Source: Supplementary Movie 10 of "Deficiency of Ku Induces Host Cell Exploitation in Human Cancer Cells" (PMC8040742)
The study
The authors delete XRCC6, the gene for the DNA-repair protein Ku70, in HCT116 human colorectal cancer cells using a Cre/loxP system switched on by 4-hydroxytamoxifen (4-OHT). They film the surviving cells to study their behaviour and their interactions with neighbouring cells.

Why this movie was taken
It is one of the live recordings of Ku70-null HCT116 cells, made after about 5 days in 10 nM 4-OHT. Cultures for these recordings mixed cells given green (H2B-EGFP, Palm-EGFP) or red (H2B-mRFP, Palm-tdTomato) nuclear and membrane reporters, but the first and last frames show only grey phase contrast, in a single panel. Yellow arrows were added to point out cells of interest; the caption speaks of one cell, but two arrows are present in the last frame. The stated interval is 5 min; the printed clock, read as h:min:s, runs from 00:00:00 to 30:40:00. Scale bar 25 µm.

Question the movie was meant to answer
How do the appearance, shape and position of the arrow-marked cell change over time, if at all?

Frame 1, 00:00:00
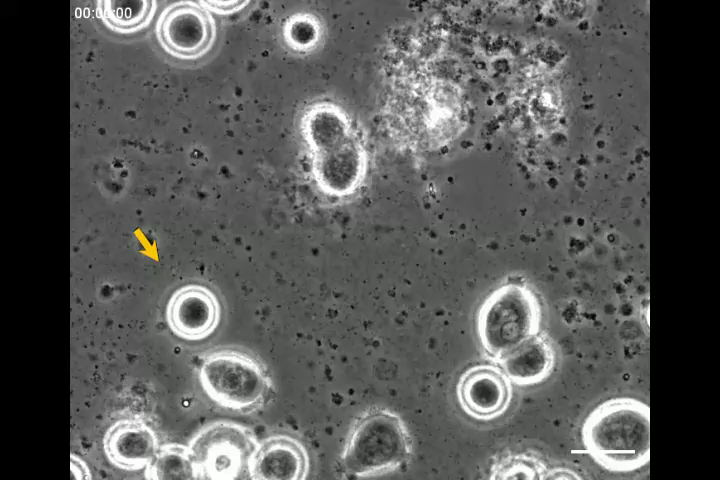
These are HCT116 cells, a human colorectal epithelial line that normally spreads flat, adheres to its neighbours and divides into compact colonies. Ku70 pairs with Ku80 into a ring that slides onto broken DNA ends and recruits DNA-PKcs for end joining. Human cells die without Ku, but why is debated: Ku80 knockout in HCT116 cells was linked to telomere loss, whereas a conditional Ku70 knockout in TREx-293 cells killed without a significant change in average telomere length or lethal DNA damage [PMC10374653]. Cre has deleted XRCC6, and after about 5 days existing Ku70 should be largely diluted or degraded. The movie asks whether a surviving cell stays put, changes shape, moves or engages its neighbours.

The culture already looks stressed: cells are sparse and many are rounded, their height giving thick phase halos, while granular heaps and scattered particles are probably remains of dead cells. The cell nearest the arrow is a smooth, isolated sphere with a dark centre and no spread edge, so it is weakly attached at most. Mitotic rounding, detachment or early dying could each look like this, and one frame cannot separate them. Other cells keep some adhesion: a few are oval or partly spread, and several press together in pairs or clusters. One oval cell in a cluster contains rounded inclusions, possibly vacuoles or engulfed material.

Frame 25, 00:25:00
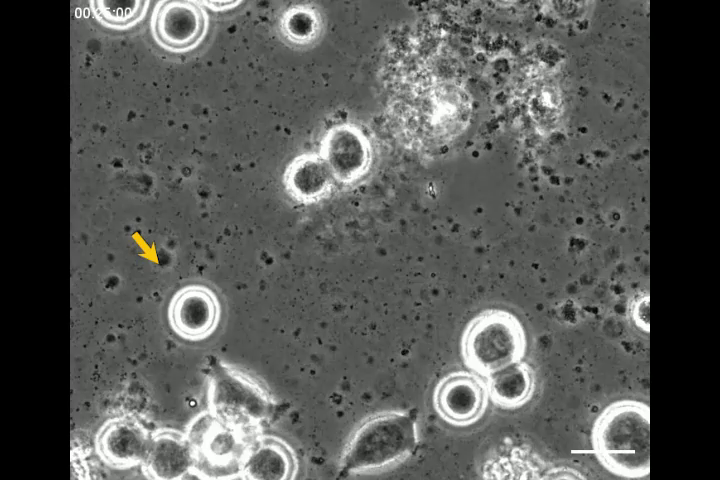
The arrow-marked cell remains a smooth, isolated sphere in nearly the same place, while its neighbours actively remodel their adhesions and cortex. It shows no blebbing, spreading or cleavage furrow, which argues against active apoptotic blebbing but does not rule out prolonged mitosis or a weakly attached, quiescent state.

The oval cell beside it first rounds up, then shifts onto the nearby cluster and respreads into an angular shape with pointed corners. Reversing its shape within 25 min suggests actomyosin contraction followed by renewed protrusion and adhesion, so rounding here need not mean death. Another cell stretches from a dome into a spindle, probably pulling between anchored ends. The pair near the remains pivots and becomes two distinct spheres still touching; this could be contact remodelling, and a late division is not excluded.

In the trio, the largest cell alternates between teardrop and round as the group turns, yet its inclusions persist, so they are lasting internal structures, though vacuole or engulfed material remains unresolved.

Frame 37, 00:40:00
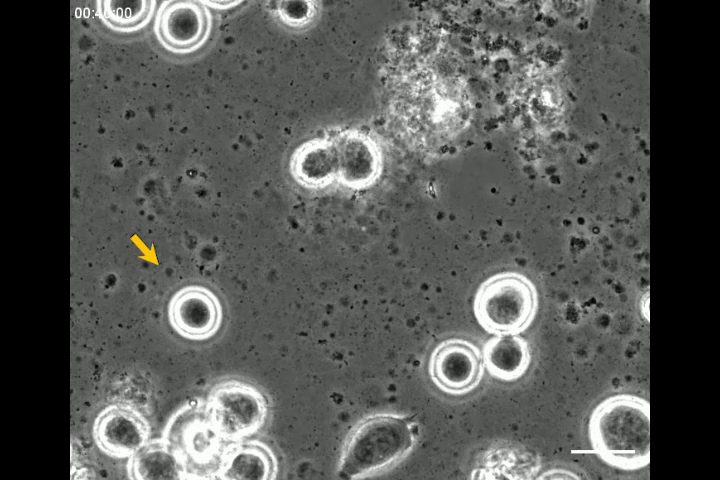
The arrow-marked cell stays a smooth, round, isolated sphere that neither spreads nor moves, while its neighbours keep cycling between adhesion and contraction. The angular cell on the adjacent cluster holds its pointed corners for about 10 min, then rounds up within a single 5 min interval. Such fast collapse probably means that its few adhesions released under actomyosin tension, so respreading was only transient. The spindle cell also loses its straight edge and becomes a teardrop, with thin strands left at one end that are probably retraction fibres, while its opposite end stays drawn out.

In the trio, the large and small cells first press along a broad, flat contact as the group straightens into a chain, then round up and swing until they touch only narrowly. Cell–cell adhesion therefore holds while cortical tension reshapes the contact. The large cell's inclusions are no longer clearly resolved, so calling them lasting structures was premature; rotation or focus could hide them. The other pair turns but stays pressed together.

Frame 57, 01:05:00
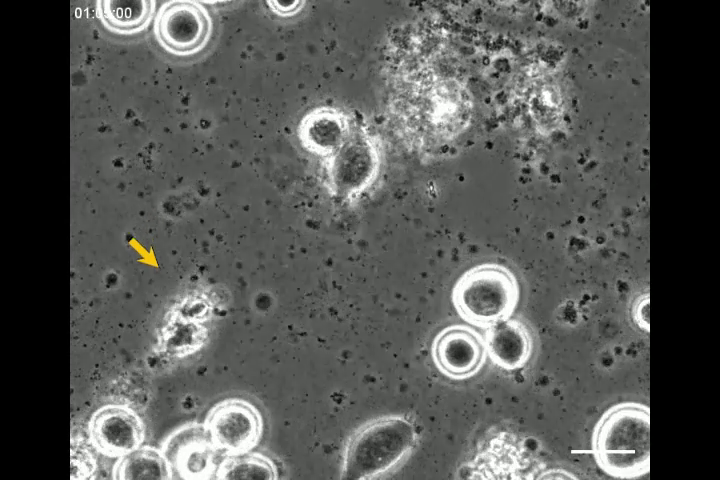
The arrow-marked cell abruptly leaves its quiet rounded state. It stays a smooth sphere through 00:50, turns slightly angular at 00:55, is elongated with a ruffled, blebbing edge by 01:00, and at 01:05 is two lobes with dark centres ringed by bubbly protrusions. Elongation followed by two lobes along the same axis within about 10 min fits anaphase and cytokinesis with strong cortical blebbing, which would make the long rounding a slow mitosis. Apoptotic blebbing and fragmentation could look similar, and without a chromatin signal this frame cannot decide; two lasting cells that smooth and spread would favour division. Either way, vigorous actomyosin contraction is probably tearing membrane from cortex.

Nearby, the pair by the remains swivels back and forth until its larger cell loses its round outline and draws out a pointed end, probably gripping the substrate while its partner stays round. The trio folds into a compact triangle, its contacts holding.

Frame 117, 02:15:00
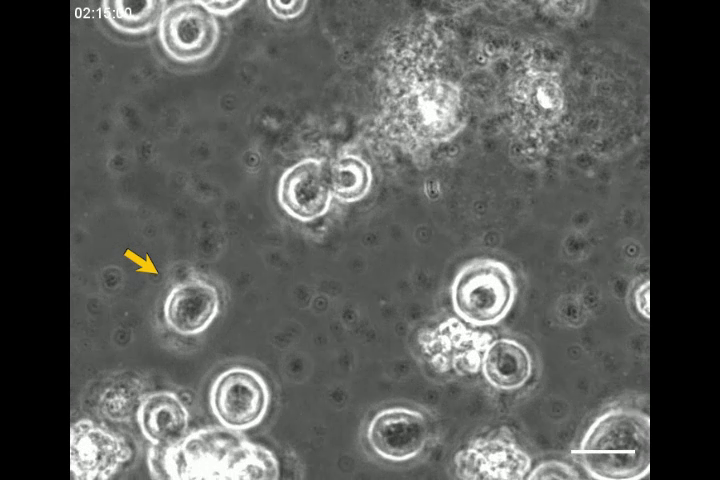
The arrow-marked cell survives its blebbing, which argues against apoptotic fragmentation. By 01:15 its cortex has smoothed into two rounded bodies, as expected after cytokinesis. They do not stay apart: they remain pressed together through 01:40, overlap into one outline with an inner ring at 01:50, and look like a single smooth cell by 02:00. The furrow may have regressed, giving a probably binucleate cell, or one daughter may have climbed onto or entered the other; phase contrast cannot separate these. The changed focus at 02:15 makes interior detail unreliable.

Violent blebbing also strikes the trio. Between 01:25 and 01:40 one small round cell breaks up into a cluster of blebs, still present at 02:15, while both neighbours stay round and touching it. The trigger therefore acts within that one cell, but blebs alone do not prove death, as the marked cell has just shown.

In the other pair, the larger cell cups its partner, then rounds up by 01:40, still attached. The teardrop cell also withdraws its point and becomes oval, probably losing its anchorage.

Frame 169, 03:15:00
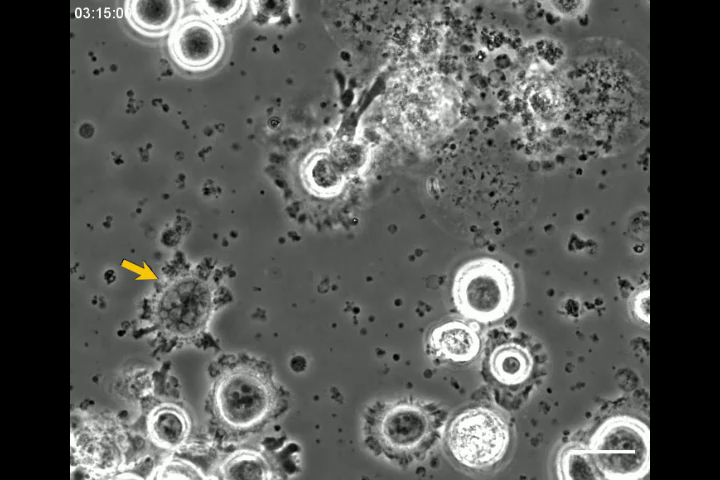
The arrow-marked cell is gripping the substrate and beginning to spread. The focal plane now lies lower, which probably exposes protrusions hidden before, but the fringe of dark, ruffled lobes keeps widening from 02:25 onward and the cell's bright halo fades as its body flattens. Branched actin growth with new adhesions probably drives this. One continuous margin surrounds the cell, consistent with the two bodies having merged or one covering the other, but nuclear number remains unresolved.

The blebbed trio cell pulls its blebs in from 02:25 and is a compact, mostly smooth sphere by 02:40. A second blebbed cell, beside the oval cell, does likewise by 02:55. Their cortices can evidently still retract blebs, though granular interiors leave their viability uncertain.

The trio's small cell draws into a taller dome while its basal fringe persists. In the other pair, the larger cell flattens by 02:40, then contracts, and a dark, branching process reaches toward the remains.

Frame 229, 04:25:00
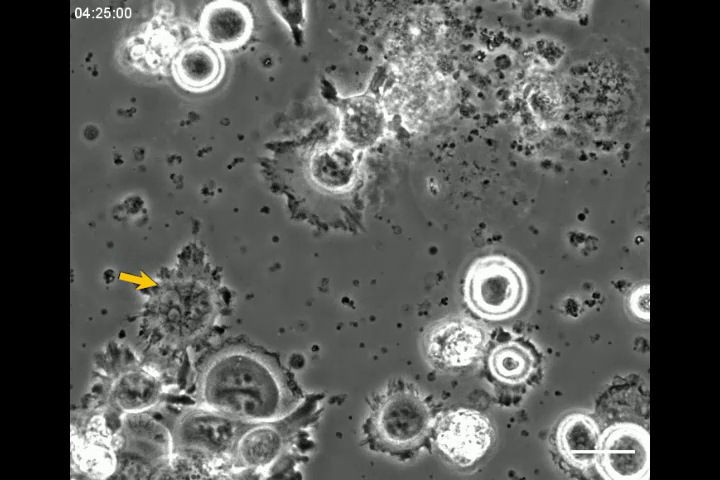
The arrow-marked cell stays alive and attached, converting its spreading into a broad, flat footprint. Its ruffled lobes keep extending and retracting around the margin, growing longest on the side away from the neighbouring cluster by 04:00, while the opposite side meets the spreading neighbours by about 04:15. Its flattened centre now shows many rounded compartments separated by dark seams rather than one smooth nucleus. These could be micronuclei after a failed mitosis, or vacuoles.

Neighbours also gain adhesion. The small round cell in the cluster loses its halo by 03:40 and sends out lobes. The large cell beside it flattens sharply between 04:00 and 04:15, exposing a broad dark central region with nucleolus-like spots and a crease across it; whether this holds one nucleus or more is not yet clear. In the pair by the remains, both cells now grip the substrate.

Elsewhere, one smooth sphere in another group breaks into blebs around 04:15. Both previously rerounded granular cells become ragged again, so their recovery was probably temporary.

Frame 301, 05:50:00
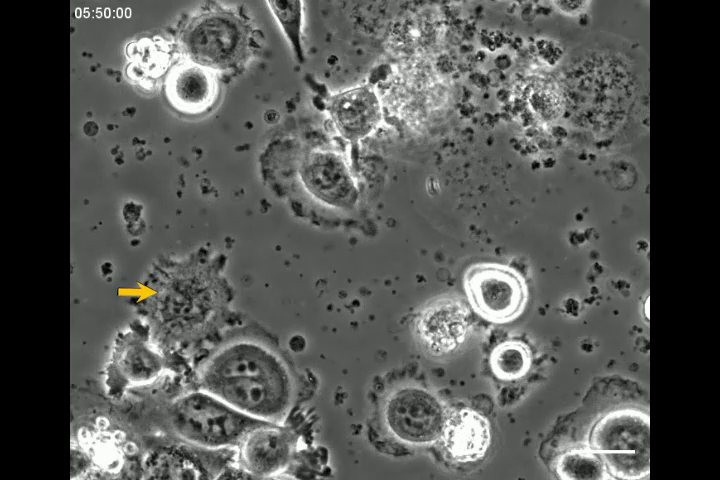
The arrow-marked cell holds its adhesion and keeps flattening: its long lobes shorten into a lower, more even ruffled rim, as if protrusion and retraction are nearing balance. It stays in place beside the cluster. Its centre becomes finely mottled, and no single nucleus appears, so micronuclei and vacuoles both remain possible.

Spreading continues elsewhere. In the group with the shattered cell, one sphere loses its halo from 04:50 and by 05:05 is flat with a fringe and visible nucleus. Another cell, in the pair at the field's edge, pushes out a broad lamella. The trio's large sphere turns asymmetric and puts out a small tuft, probably its first foothold.

Attachment is reversible: the small cell under the arrow-marked one pulls in its lobes after 05:20 and becomes angular. In the large cell beside it, nucleoli now lie on both sides of the crease, suggesting a folded nucleus or two abutting nuclei.

The shattered cell keeps large, separate blebs through 05:35, then draws them into a tighter cluster by 05:50. Its cortex can still contract, so death is not established.

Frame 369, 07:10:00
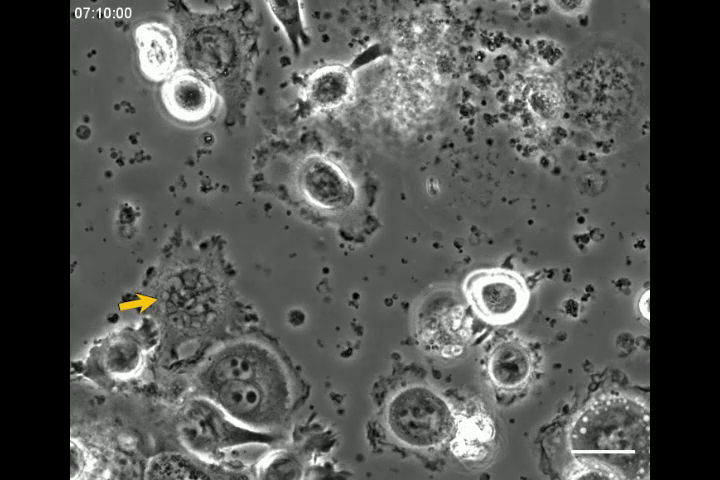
The arrow-marked cell stays alive, flat and anchored beside the cluster while its interior becomes easier to read. Spiky lobes push out around 06:15, then settle into a shorter rim, so its edge stays active without moving the cell. Its centre now resolves into a compact group of rounded compartments between dark seams. That favours a fragmented, multilobed nucleus, as expected after chromosome missegregation or mitotic exit without proper division, though vacuoles are not excluded. The large cell below shows two rounded outlines, each with nucleoli, so it is probably binucleate rather than creased.

The shattered cell goes on recovering its outline: by 06:00 most blebs are drawn in, one or two lingering lobes shrink over the next hour, and at 07:10 it is a smooth-edged, two-lobed body. Its flat neighbour extends a lamella past the adjoining sphere.

In the pair by the remains, the upper cell lets go of its partner between 06:55 and 07:10 and rounds up, tethered by a dark process. The trio's small cell loses its halo and spreads.

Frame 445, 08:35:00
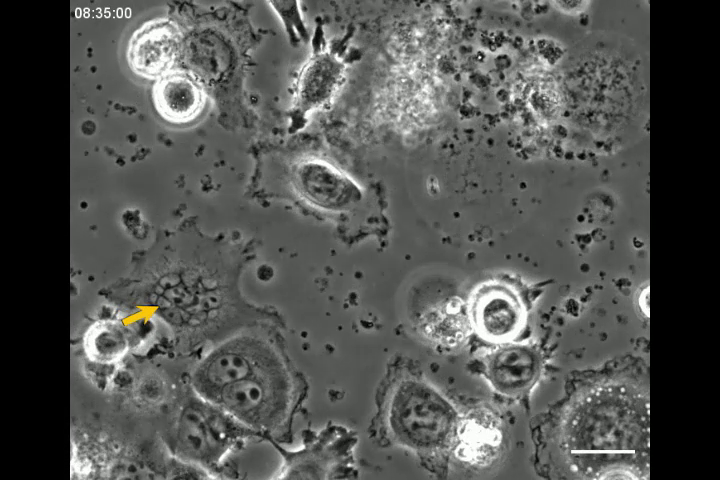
The arrow-marked cell stays anchored and converts its ruffled margin into a thinner, broader lamella. A smooth concave edge appears on one side by about 07:35, the spiky lobes have given way to a lower rim by 07:50, and by 08:35 concave edges run between pointed corners, suggesting that contractile tension now pulls against a few firm adhesions. Its central compartments sharpen, and several contain dark spots resembling the neighbour's nucleoli. This strengthens the case for a fragmented nucleus or many micronuclei over vacuoles, though only a chromatin signal would prove it. Fine radial strands around them are probably mitochondria or cytoskeletal bundles. The large neighbour's two nuclei now have distinct outlines lying side by side, supporting binucleation.

Other cells still lose and regain grip. The small cell touching the arrow-marked one stretches and ruffles, then rounds up around 08:10. The tethered upper cell elongates along its process, releases it and contracts into a sphere by 07:55, then from about 08:15 repolarizes along a new axis with lobes at both ends. The formerly shattered cell rounds into a granular sphere, which further weakens any reading of completed death.

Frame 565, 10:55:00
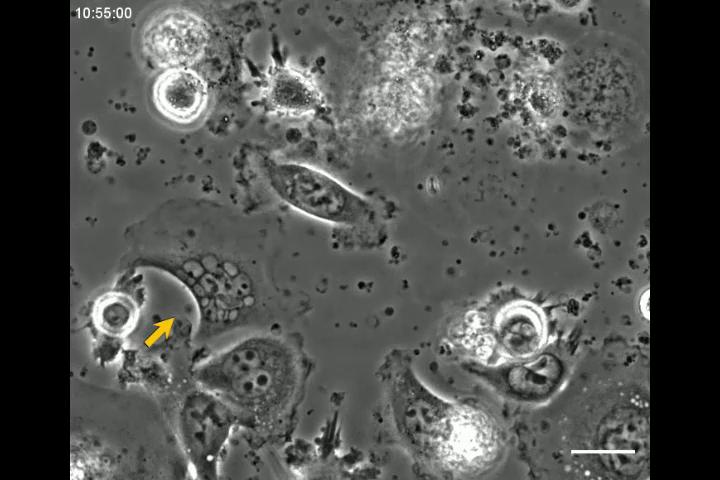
The arrow-marked cell polarizes and begins to shift as a whole, pulling away from the small rounded cell it had touched. Its edge facing that cell becomes a taut, phase-bright arc from about 09:00 and draws inward, deeply concave by 10:55. A broad, thin lamella fans out on the opposite side, and the compartments move roughly 10–15 µm away from the arc. Actomyosin tension between remaining adhesions probably pulls in the arc, while actin growth drives the lamella. The compartments now resolve as many separate rounded bodies of unequal size, several with dark spots. This favours micronuclei over a single lobed nucleus, but vacuoles could be mixed among them.

The cell beside the remains collapses into a sphere between 09:00 and 09:20, then re-extends its spikes, so it regrips quickly. Its former partner stretches into a spindle. The trio's small cell flattens beneath the sphere, revealing a deeply cleft, probably lobed nucleus. The binucleate neighbour tapers toward the arrow-marked cell, its two nuclei still side by side.

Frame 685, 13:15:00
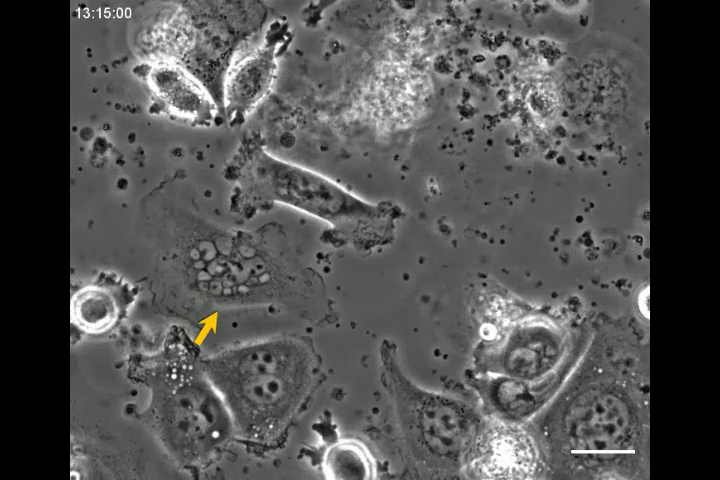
The arrow-marked cell fills in its concave rear and loses its one-sided polarity. The taut arc persists through 11:40; from about 11:45 a ruffling front pushes out from its lower end into the bay, and by 12:05 thin sheet covers the former gap and the arc is gone. New protrusion, more than release of trailing adhesions, probably abolishes it. The cell then stays broadly spread, with thin margins on several sides, and its compartments shift only about 8 µm, so it remodels more than it migrates. A new concave edge forms by 12:50 but does not last. Its many unequal compartments persist, while the small rounded neighbour drifts away.

The sphere touching the formerly shattered cell probably divides and then rejoins. It turns irregular and bright at 12:05, is two smaller spheres by 12:15, and these stay distinct until about 13:00. They then press into one outline that by 13:15 is a single elongated, ruffled body, much as the marked cell did earlier. Failed cytokinesis would explain this. The shattered cell breaks into bubbles again. The spiked cell near the remains rounds by 12:30 and re-elongates by 13:15.

The spindle cell becomes concave-sided between two ruffled ends, probably pulling both ways. The trio's sphere flattens, revealing nuclear structure.

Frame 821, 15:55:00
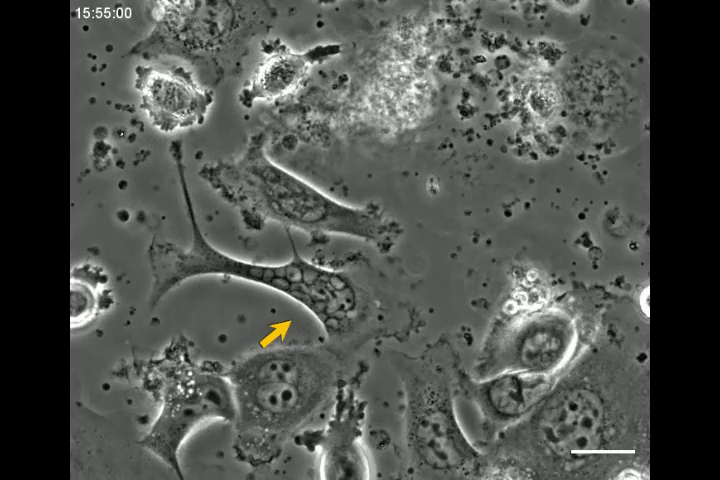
The arrow-marked cell repolarizes and moves. Its edge facing the spindle cell bends into a taut arc by 13:45 and deepens through 14:35, and the opposite edge tightens too by about 14:50. By 15:00 much of the broad sheet has drawn in, leaving a thin process still gripping at its tip. Contraction between persistent adhesions probably shapes these edges, while a lamella advances past the binucleate neighbour toward the former trio. The process shortens and thickens by 15:30, then is long again by 15:55, so it is not just a passive retraction fibre.

The compartments move roughly 35 µm with the body, and several trail in single file through the narrow neck. They therefore behave as separate, movable bodies, which argues against one lobed nucleus but fits either micronuclei or vacuoles.

The spindle cell flattens, exposing its nucleus. Near the remains, two cells link by dark processes and separate by 14:20, when one rounds before re-extending.

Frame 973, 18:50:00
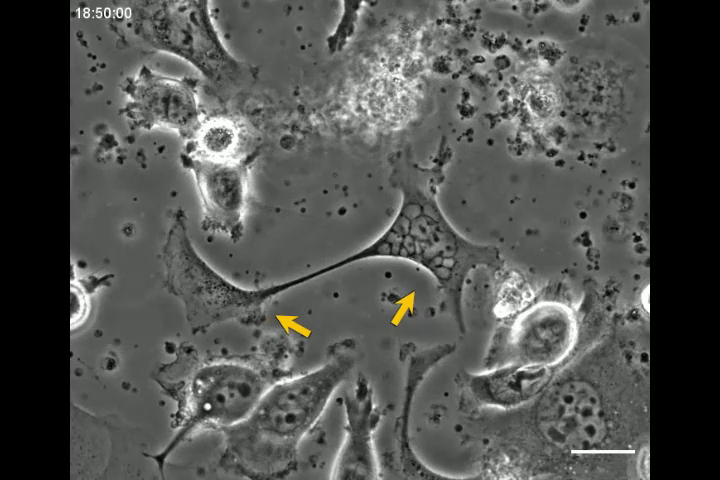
The arrow-marked cell pulls itself into two spread territories joined by a thinning bridge, and a second arrow, fading in from about 16:40, now marks the rear one. The front body carries the visible compartments about 45–50 µm toward the former trio, while the rear stays nearly in place. The neck narrows steadily, still holding compartments until about 17:50, and by 18:50 is a dark strand some 45 µm long. Opposed traction probably stretches it, because both ends spread and anchor: the rear absorbs its long process after 17:50 and fans into a granular sheet with no visible nucleus. Traction-driven cytofission is possible, but the bridge is intact.

The compartments pack like foam, some pale and others with dark spots, so vacuoles among micronuclei remain plausible.

The former spindle cell touches the front body with its long tail from about 17:25, then between 18:25 and 18:50 releases it and contracts against the cell from the remains, which had crawled over to join it by 16:55. The cell that had split and rejoined around 12:15–13:15 flattens and by 18:50 shows two nuclei pressed together. This is the result expected when cytokinesis fails.

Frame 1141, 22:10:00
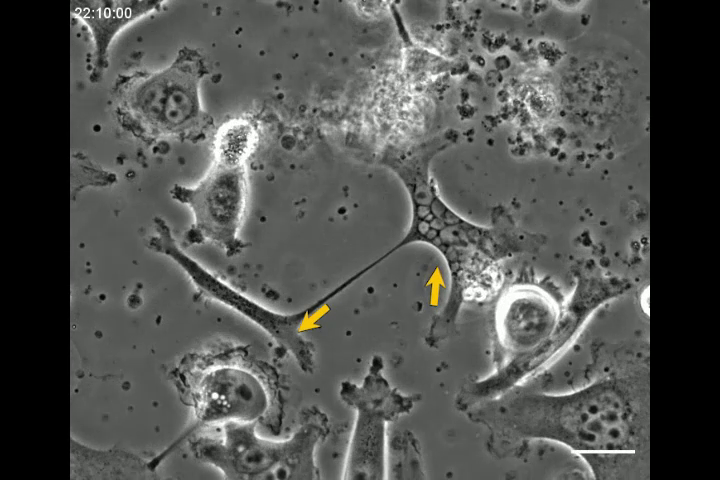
The arrow-marked cell stays one cell under tension, its bridge neither snapping nor reeling the two ends together. The strand remains continuous and lengthens only modestly, from about 45 to 50 µm, so the fast stretching has given way to near balance between opposed tractions. Cytofission therefore remains only a possibility.

The rear territory remodels most: its sheet draws in from about 20:00 while a second foot grows toward the lower neighbour, and by 22:10 it is a narrow spindle gripping at two ruffled ends, with the bridge pulling on its bent middle. It still shows no visible nucleus, so local actin and adhesion machinery probably sustains this activity. The front body's concave edges deepen, squeezing its compartments toward the side that meets the bubbly remains. These come to overlap its lobe by 22:10, but phase contrast cannot show whether they are engulfed.

Nearby, the sphere between the two upper-left cells spreads by 20:00, then rounds up by 21:35. The cell beneath the trio's sphere stretches into a spindle alongside it.

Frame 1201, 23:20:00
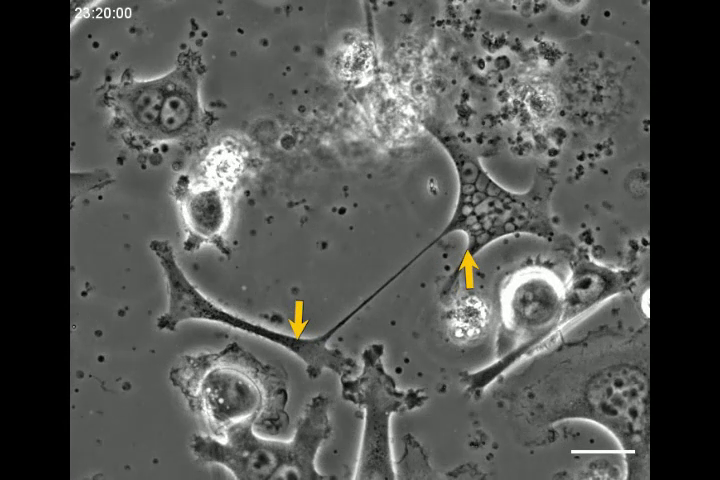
The arrow-marked cell resumes pulling its two territories apart, so the near balance described earlier was only temporary. The bridge stays continuous but lengthens from about 50 to 65 µm and thins further. The front body advances roughly 20 µm away from the rear, carrying its foam-like compartments, while its trailing foot narrows and largely withdraws by 23:20. The rear opposes this pull with a forked end, and from about 22:55 its other foot reaches toward the lower neighbour, meeting it by 23:20. Still with no visible nucleus, the rear probably relies on existing actin and adhesion machinery; in other cells, crawling in two dimensions survives experimental removal of the nucleus [PMC7500557]. Cytofission grows more plausible, but no break has occurred.

The bubbly body slips off the front lobe by 22:45 and stays outside as a granular sphere, which argues against the engulfment considered earlier.

Nearby, the neighbour beside the rear releases its long tail between 22:55 and 23:05. The cell beneath the granular sphere rounds up between 23:05 and 23:20 as that sphere becomes bubbly, while the cell that rejoined after splitting keeps two side-by-side nuclei with nucleoli.

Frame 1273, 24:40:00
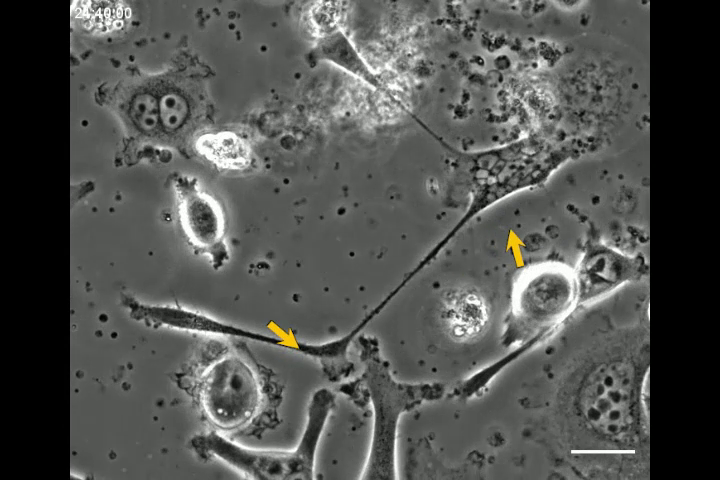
The arrow-marked cell keeps its two territories joined, and the bridge thickens rather than breaking. From about 24:00 the front body pushes a foot back along the strand, and by 24:40 the strand is visibly thicker along its length, though still stretched to about 70 µm. Cytoplasm is probably being drawn from the front body into it, which for now weakens the case for imminent cytofission.

The front body still pulls away: its compartments shift roughly 10–15 µm, and by 24:40 its broad concave flank has collapsed. A second tether, seen from 24:15, thins to a strand leading to a dark foot in the remains. This may be its own trailing arm or a neighbour's process.

The rear folds its forked end into one tapered tip by 24:40, perhaps as one adhesion released, and remains a spindle without a visible nucleus.

Nearby, the rounded cell grows ruffled tufts at opposite poles and separates from the granular sphere, which has pulled in its blebs.

